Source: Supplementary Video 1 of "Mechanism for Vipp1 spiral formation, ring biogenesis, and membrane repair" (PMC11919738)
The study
The authors purify Vipp1, an ESCRT-III-like protein from the cyanobacterium Nostoc punctiforme, and use fluorescence microscopy, fast atomic force microscopy (F-AFM) and electron microscopy to study how it assembles and behaves on membranes in vitro.

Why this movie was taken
It is part of the basic F-AFM description of Vipp1 on supported lipid bilayers. There are no cells and no fluorescent label. Bilayer patches made from E. coli total lipid extract lie on mica in buffer. In these experiments a patch was imaged first and Vipp1 (3.5-7 µM final) was injected during imaging; the low-salt condition (0-10 mM NaCl) is likely here but not stated for this file. Two panels show the same field: left appears to be height (brighter is higher), right probably the phase signal; neither is labelled. The printed clock runs from 0.00 to 99.36 s over 70 frames, about 1.44 s apart. The injection time and scale are not given.

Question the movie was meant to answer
Does the membrane patch surface change over time with Vipp1, and if so where, how fast and in what form?

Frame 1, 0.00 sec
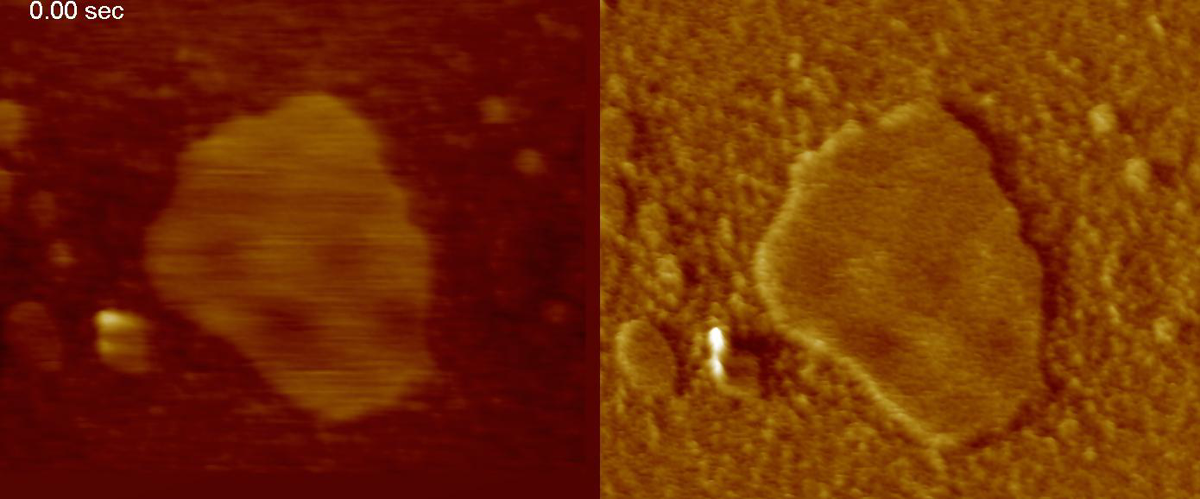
The system is an island of E. coli lipid lying flat on mica, a single bilayer whose charged lipids (phosphatidylglycerol and cardiolipin, alongside phosphatidylethanolamine) offer a docking surface for Vipp1. Vipp1 is a bacterial relative of ESCRT-III that helps maintain plasma and thylakoid membranes. From other work, its N-terminal amphipathic helix inserts among anionic lipids, favouring stressed or loosely packed membrane, and its subunits polymerise into rings, rods, and, on flat bilayers, spirals and sheets. A patch offers both a flat face and an exposed rim, where lipids must curve sharply to hide their tails, so the experiment can test where assembly begins and how fast it spreads.

At the start the membrane looks essentially bare. The patch stands as a plateau above the mica with a continuous, gently curved rim, and neither panel resolves filaments, spirals or rings on it. Its face has only broad, shallow, lower areas, which could be uneven support or lipid packing; the fine horizontal streaks come from line scanning. Small grains and discs on the surrounding mica are probably lipid fragments or adsorbed material, and the taller particle beside the patch cannot be identified. Vipp1 may not yet have been injected, or may be present without resolvable polymer.

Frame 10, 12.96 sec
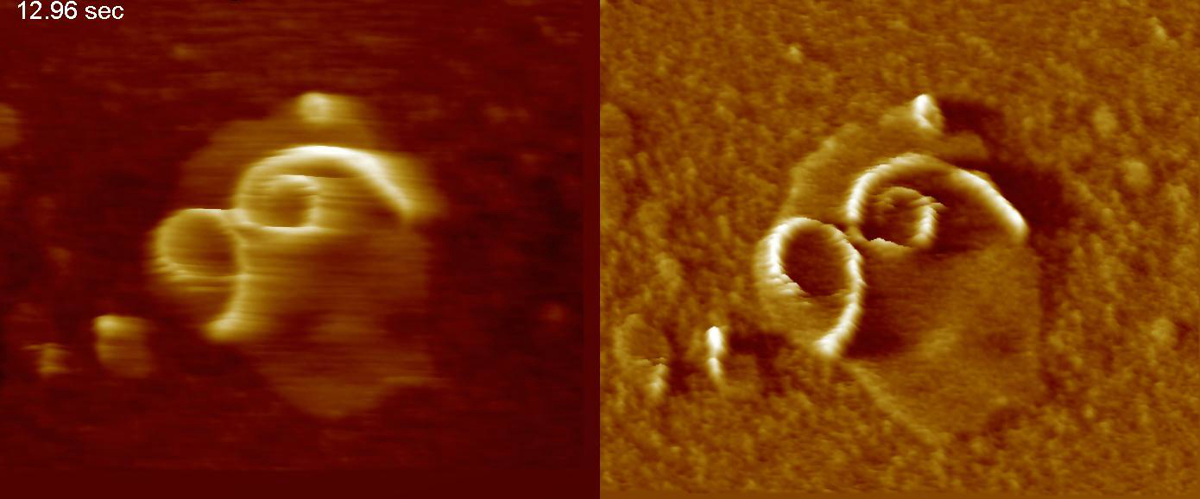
Vipp1 is now assembling on the membrane, most likely by nucleating at the rim and elongating inward, so active protein had reached the patch by about 1.5 s. A raised spot sits on one side of the rim at 1.44 s and is already pushing inward at 2.88 s; a second appears on the opposite flank at 4.32 s, and a third deposit at the tip of the patch by 8.64 s. The first two become tall ridges whose outer ends stay at the rim while their free ends cross the face and curl, one into a spiral by 11.52 s and the other into a loop that looks nearly closed by 12.96 s. At 12.96 s polymer also starts at the edge of a small lipid disc on the mica.

Exposed, strained lipid at the rim probably favours helix insertion, and the coiling suggests intrinsically curved polymer. The ridges are probably thick filaments or bundles, though height alone cannot exclude lifted membrane. Where subunits add is unresolved, and motion during scanning probably flattened the early loops. Much of the remaining face still lacks resolvable polymer.

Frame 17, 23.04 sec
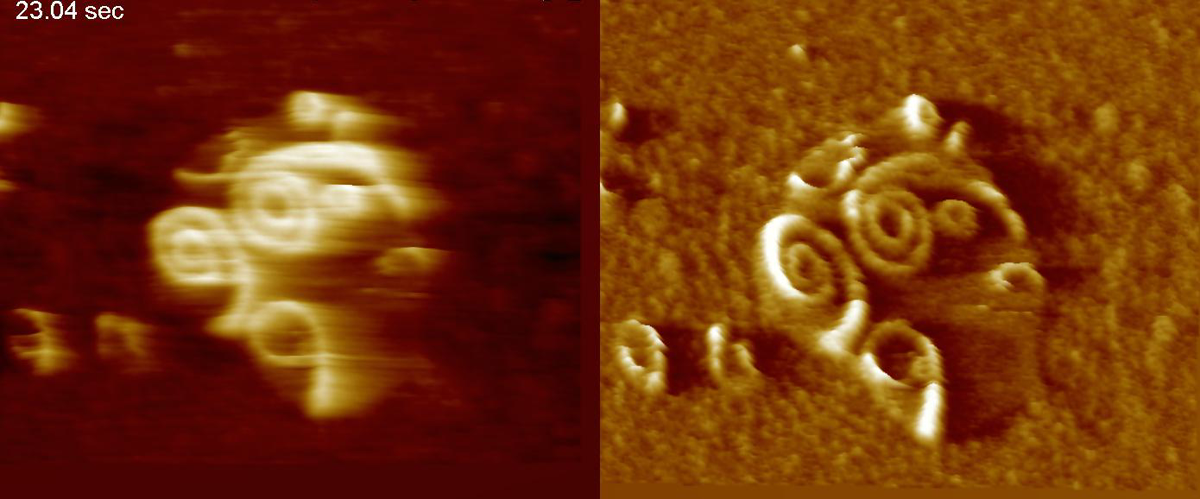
Vipp1 is filling the spirals by winding inward while new assemblies keep starting, mostly at the rim. The first two spirals gain inner turns and become concentric coils by 23.04 s, while their outer turns hold nearly still. That favours subunit addition at the inner tip, though sliding or tightening of the polymer could contribute.

A third filament repeats the sequence faster. It appears at the lower rim at 17.28 s, reaches well into the face by 20.16 s, bends over at 21.60 s and is nearly a closed loop by 23.04 s. Its sharp corner at 20.16 s is probably a free end moving during the scan. Such repetition points to curvature built into the polymer.

Further deposits arise along the upper flank and, at 23.04 s, on the opposite rim. A rounded one inside the upper spiral's arc has no resolved link to the rim, so some nucleation may occur on the face. Small islands on the mica also become ring-like, supporting their identity as lipid fragments, where Vipp1 probably assembles along short rims.

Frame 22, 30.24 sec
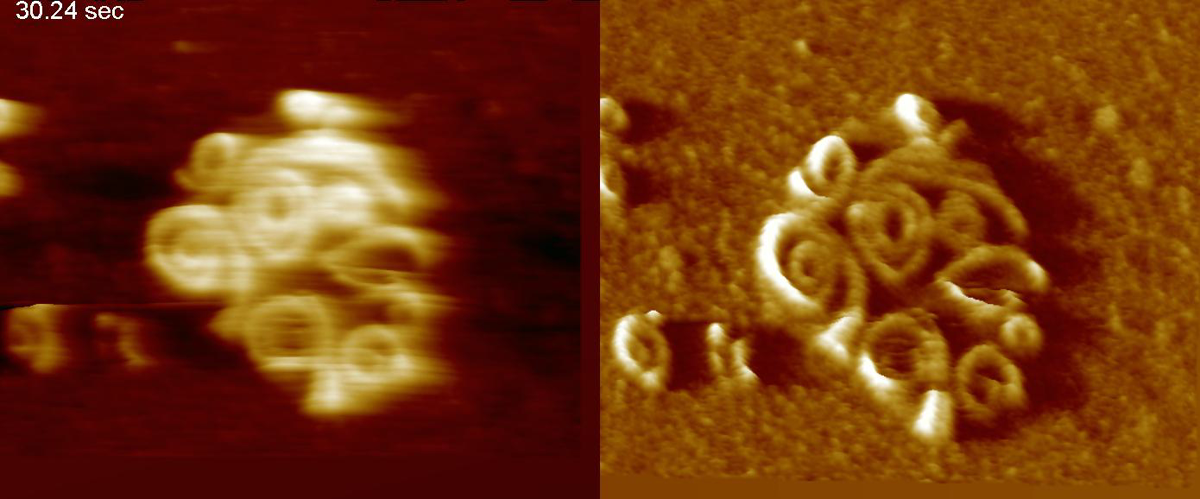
Vipp1 is now colonising the last largely bare flank, and again the new polymer starts at or near the rim. The deposit there opens into a loop by 24.48 s, then widens and stretches inward by 30.24 s. Below it, a speck at 24.48 s rounds up but stays small, while another filament appears as an arc at 25.92 s, closes into a ring by 27.36 s and gains inner structure by 30.24 s. The ring near the upper spiral also closes.

These loops close faster than the first ones, perhaps because they are smaller or because more protein has reached the membrane after injection. Their varied sizes suggest a flexible preferred curvature, with growth limited by the remaining membrane.

The established coils largely keep their places, but the upper spiral's outer turn becomes pointed, toward the gap between its neighbours. Crowding or tension in the shared membrane could bend it. The patch outline is becoming lobed around the assemblies, so the rim itself may be remodelling, though membrane and polymer heights cannot be separated here.

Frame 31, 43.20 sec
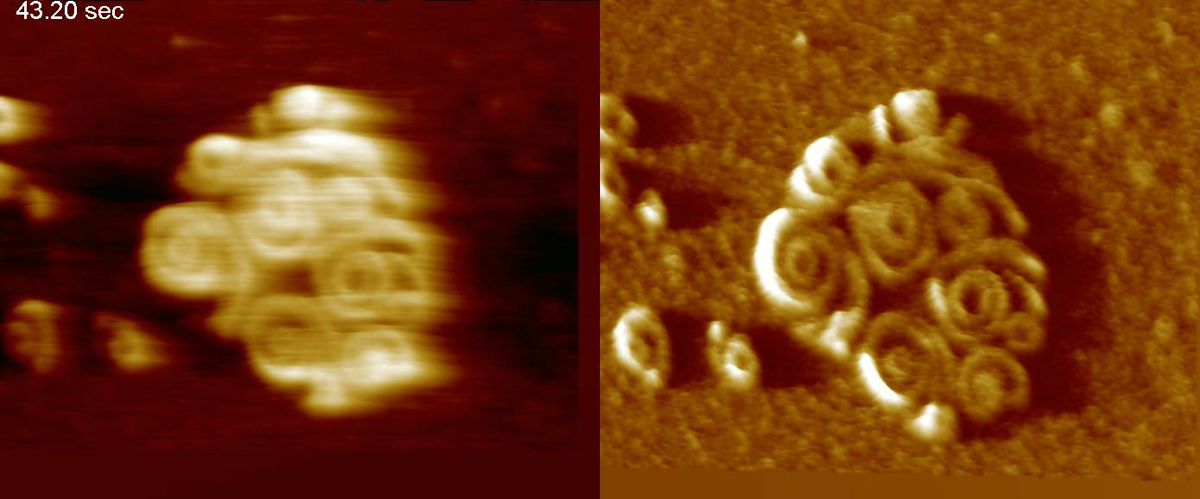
Vipp1 is shifting from starting new coils to filling in those it has. The last large filament, anchored on the rim just below the earliest filament's foot, still has a ragged inner end at 31.68 s, probably because it moves during the scan. It curls into a tight loop by 34.56 s, then more slowly gains inner turns, becoming a nested coil by 43.20 s. A free end that steadies as it winds fits a polymer with built-in curvature, stabilised by contact with the membrane and neighbouring turns.

The lower coils also lose their open centres, so inward growth continues while most outer turns stay put. The upper spiral's pointed turn is blunter at 36.00 s but sharpens a little again between 38.88 and 41.76 s, so the bend is at most partly reversible; an elastic turn pressed by its neighbours would behave this way. New polymer is confined to small deposits along the upper rim and to mica islands, one of which closes into a ring by about 40 s.

Large new coils are probably limited by free membrane, though depletion of nearby protein could contribute. A low gap persists between the coils; whether it is bare bilayer or exposed mica is unclear.

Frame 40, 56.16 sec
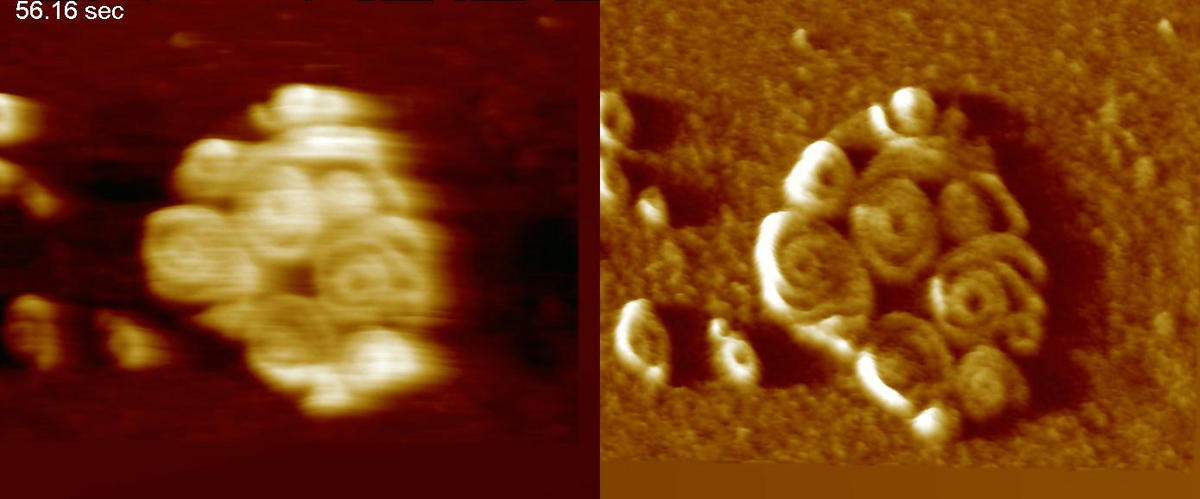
Vipp1 is now packing the coils it already has more tightly, and growth is gradual, with no new large coil starting. The coil on the flank opposite the earliest filament's foot, the second to form, changes most: its loosely spaced turns are joined by finer inner ones until, by about 54.72 s, it is a broad, nearly filled whorl. The upper and lower coils likewise become more solid, and the small ring on the upper rim closes down as a neighbouring deposit merges with it. This fits continued subunit addition inside each spiral, although turns tightening against one another could look similar.

The second coil's rim foot, where its filament has stood tall since it first appeared, flattens between 44.64 and 47.52 s into a ridge along the edge. The filament's outer end probably lies down along the rim as its coil fills, so the anchors are not fixed.

The low gap between the coils narrows slightly but stays uncolonised. Its floor reads well above the nearby mica, and the drop into it resembles the earlier drop from a coil onto bare bilayer more than the drop onto mica. Bare bilayer therefore seems likelier than exposed mica, though a gap this narrow may not be fully traced. Vipp1 apparently nucleates poorly on a flat face away from edges.

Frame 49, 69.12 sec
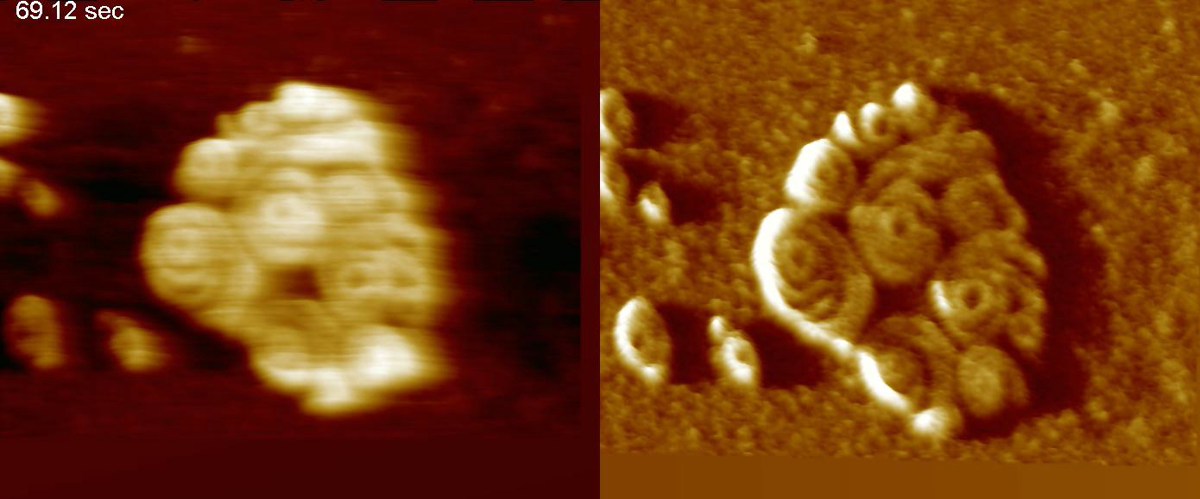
Vipp1 is now using the last exposed edge, while the large coils are close to a packed, stable state. Along the upper rim, the stretch between two existing rings carried just one short deposit at 57.60 s. A second stands beside it in the next scan, at 59.04 s, and by 69.12 s the one nearer the top has rounded into a tiny ring with a resolved centre. Nucleation therefore continues where rim remains free, which supports space as a limit on new large coils and argues against complete depletion of active protein. The small size probably reflects the narrow strip available, and shows that the polymer tolerates tight curvature.

The flattened foot of the second coil, still lumpy at 56.16 s, smooths by 60.48 s into a continuous edge running into that coil's outer turn, probably as the polymer realigns along the rim. The upper-flank coils look more filled, but the other large coils barely shift, and the low central gap stays open.

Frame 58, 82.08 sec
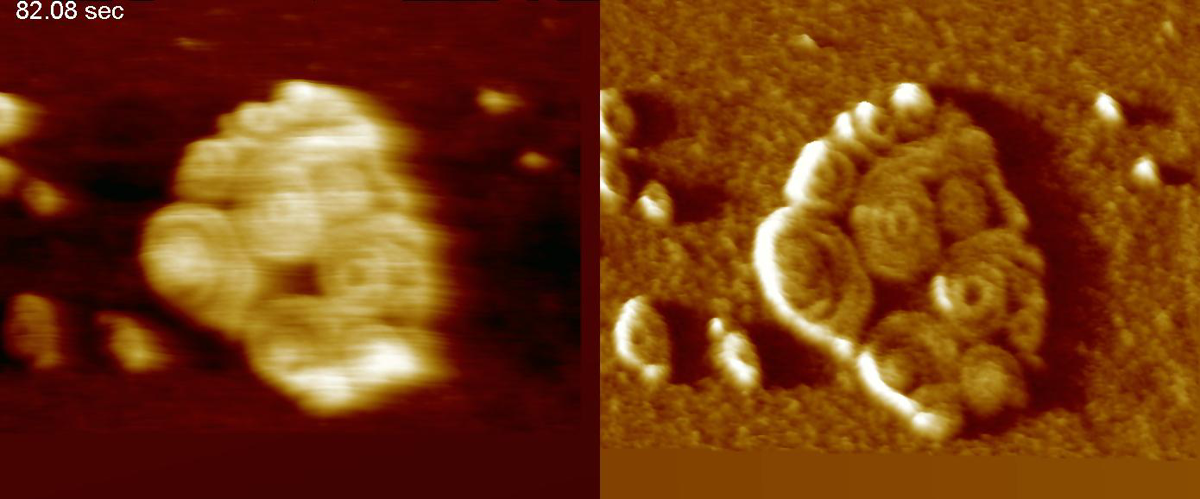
Vipp1 nucleates late on tiny lipid discs on the mica, while the large coils settle. At 70.56 s raised material appears on two discs beyond the far flank, both at least faintly visible since the start; it fills out by 72.00 s and then barely changes. Polymer arising exactly on two pre-existing discs points to local assembly on lipid rather than random adsorption, although landing of preformed assemblies cannot be excluded. Another small disc on the other side of the patch stays bare, so the delay probably reflects rare, chance nucleation on very small membranes. Active protein evidently remains.

The second coil's middle goes from spaced rings to a raised centre at about 81-82 s while its outer turns stay nearly fixed. Late addition or tightening at the inner end fits this. The central coil, the earliest spiral, keeps a pit, though it becomes shallower.

At the lower tip, the third filament's rim foot is still a separate knob at 69.12 s but merges into the edge ridge by about 77.76 s. It repeats what the second filament's foot did, so filaments apparently lie down along the rim as their coils mature. The low central gap stays open.

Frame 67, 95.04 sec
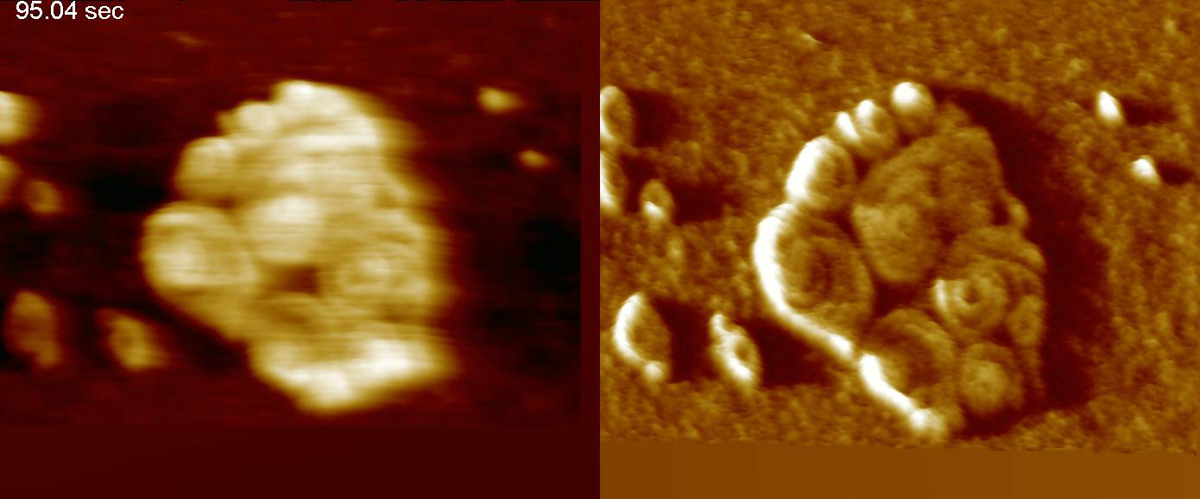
Vipp1 is still reworking the centres of its coils while their outer turns hold. The second coil's centre, newly raised at 82.08 s, stays higher than its surrounding turns throughout, so the rise was lasting. The central coil's middle also stands slightly higher from 86.40 s on, but it reached a similar height near 68 s, so this rise may be fluctuation. Its pit fades gradually rather than closing at once: it can still be made out in several scans up to 93.60 s and is weakest at 95.04 s.

Subunits adding at the inner end could close such openings. Raised centres could also mean that tightly curved inner turns are leaving the plane, as yeast Snf7 spirals do on soft supports (PMC9023468); these authors also describe increasing height of spiral inner turns as Vipp1 spirals mature. Topography cannot tell stacked polymer from lifted membrane, and the rigid mica should oppose deformation.

The smaller coil beside the central one is less distinct after about 89 s, which is probably limited resolution. The last large coil keeps its central pit. The rim assemblies, the polymer on the mica discs and the low gap hold their places, so rearrangement now occurs mainly within existing coils.

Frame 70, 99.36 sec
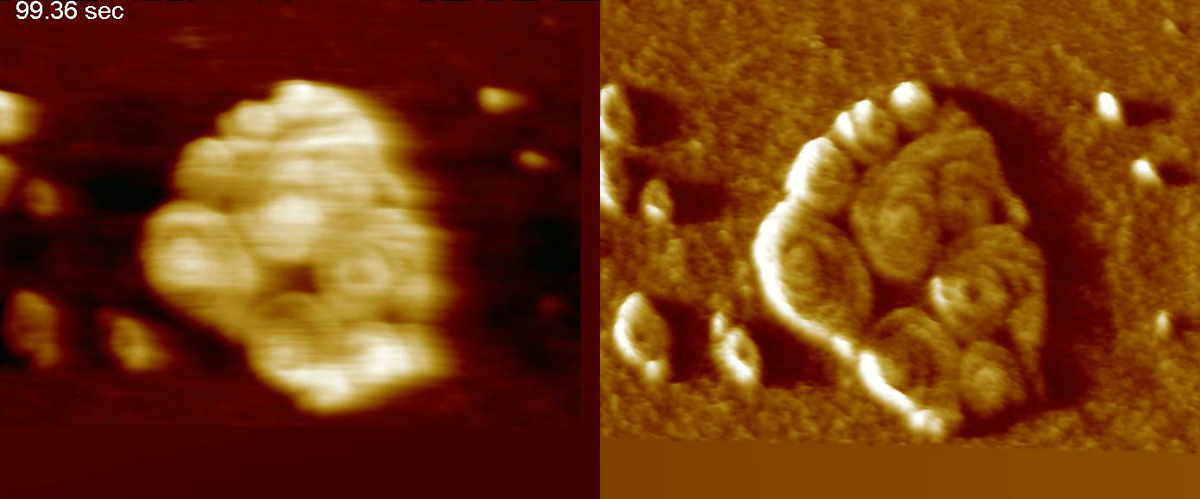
Vipp1 coils on the patch have reached a nearly steady, packed state, yet nucleation elsewhere is not over. In the last scan, at 99.36 s, a third small disc on the mica, faint and unchanged until then, suddenly carries raised material. Its abrupt start resembles the two earlier discs and suggests that active protein is still present, so large coils are probably limited by edge and membrane rather than by protein supply. One scan cannot show whether this deposit lasts.

On the patch no new coil forms or spreads in these last four seconds. The outer turns and rim assemblies hold their places, the second and central coils keep raised middles, and the last large coil still has a central pit. Turns in the smaller coil beside the central one are visible at 96.48 s, blur at 97.92 s and return at 99.36 s, so that change reflects limited resolution or small movements rather than remodelling.

The low gap remains uncolonised, although slow subunit exchange would be invisible here. Over the whole recording, Vipp1 remodels a smooth patch into tightly packed spirals and rings, mostly starting from the rim and winding inward, with raised material reaching half its final area by about 22 s and nine-tenths by about 35 s.

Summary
Vipp1 polymerises on a supported bilayer into curved filaments that usually start at the patch rim, extend over the face and wind inward. From other work, its amphipathic helix prefers anionic, stressed membrane, which probably explains the rim bias. The patch is smooth at 0.00 s. Deposits appear at the rim at 1.44 and 4.32 s and curl into a spiral and a near-closed loop by 12.96 s. By 23.04 s these are multi-turn coils and a third filament has looped. New coils colonise the remaining flank by about 30-35 s.

Coils then gain inner turns and pack together until about 56 s while most outer turns hold, favouring inner-end growth over, but not excluding, tightening of existing polymer. The rim feet of the second and third filaments later flatten into the edge (44.64-47.52 and 69.12-77.76 s). Small rings still form along the free upper rim at 59.04-69.12 s and on mica discs from 70.56 s, so active protein remains. From about 80 s, changes on the patch are mainly in coil centres. Available edge and membrane probably limit further large coils.

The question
Yes, the surface changes markedly. The movie answers where and in what form clearly, how fast in relative terms, and why only partly. Raised polymer starts mostly at the rim (1.44-8.64 s) and spreads inward as spirals, rings and concentric coils (0.00 against 23.04 s). It reaches half its final area by about 22 s and nine-tenths by about 35 s; later frames show packing, small rim rings and centre remodelling (82.08 and 99.36 s). Individual loops close within a few seconds. Without a scale or injection time, absolute growth rate and lag cannot be measured. Vipp1 is the likely cause, but the movie has no protein-free control, and topography does not identify the polymer.

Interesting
First, tiny discs on the mica stay unchanged for a minute or more and then gain polymer within one or two scans, two at 70.56 s and a third at 99.36 s, while another stays bare. Nucleation on small membranes may be a rare, chance event. Confidence is moderate, since preformed assemblies could land there; imaging many discs of measured size would test it.

Second, the low central gap stays uncolonised although its floor looks more like bare bilayer than mica. In another movie of this study, face enclosed by rim polymer also stays largely bare for minutes. Flat bilayer away from edges may therefore resist nucleation. Confidence is moderate because the gap is narrow; height profiles at a fixed scale or correlated lipid fluorescence would settle it.

Third, the second coil's centre rises at about 81-82 s and stays raised, while the last large coil keeps a pit at 99.36 s. The central coil's smaller rise is uncertain, because it had a similar height near 68 s. Tight inner turns may stack or lift membrane. Higher-resolution F-AFM at varied force and cryo-tomography of coils on membranes could distinguish these.

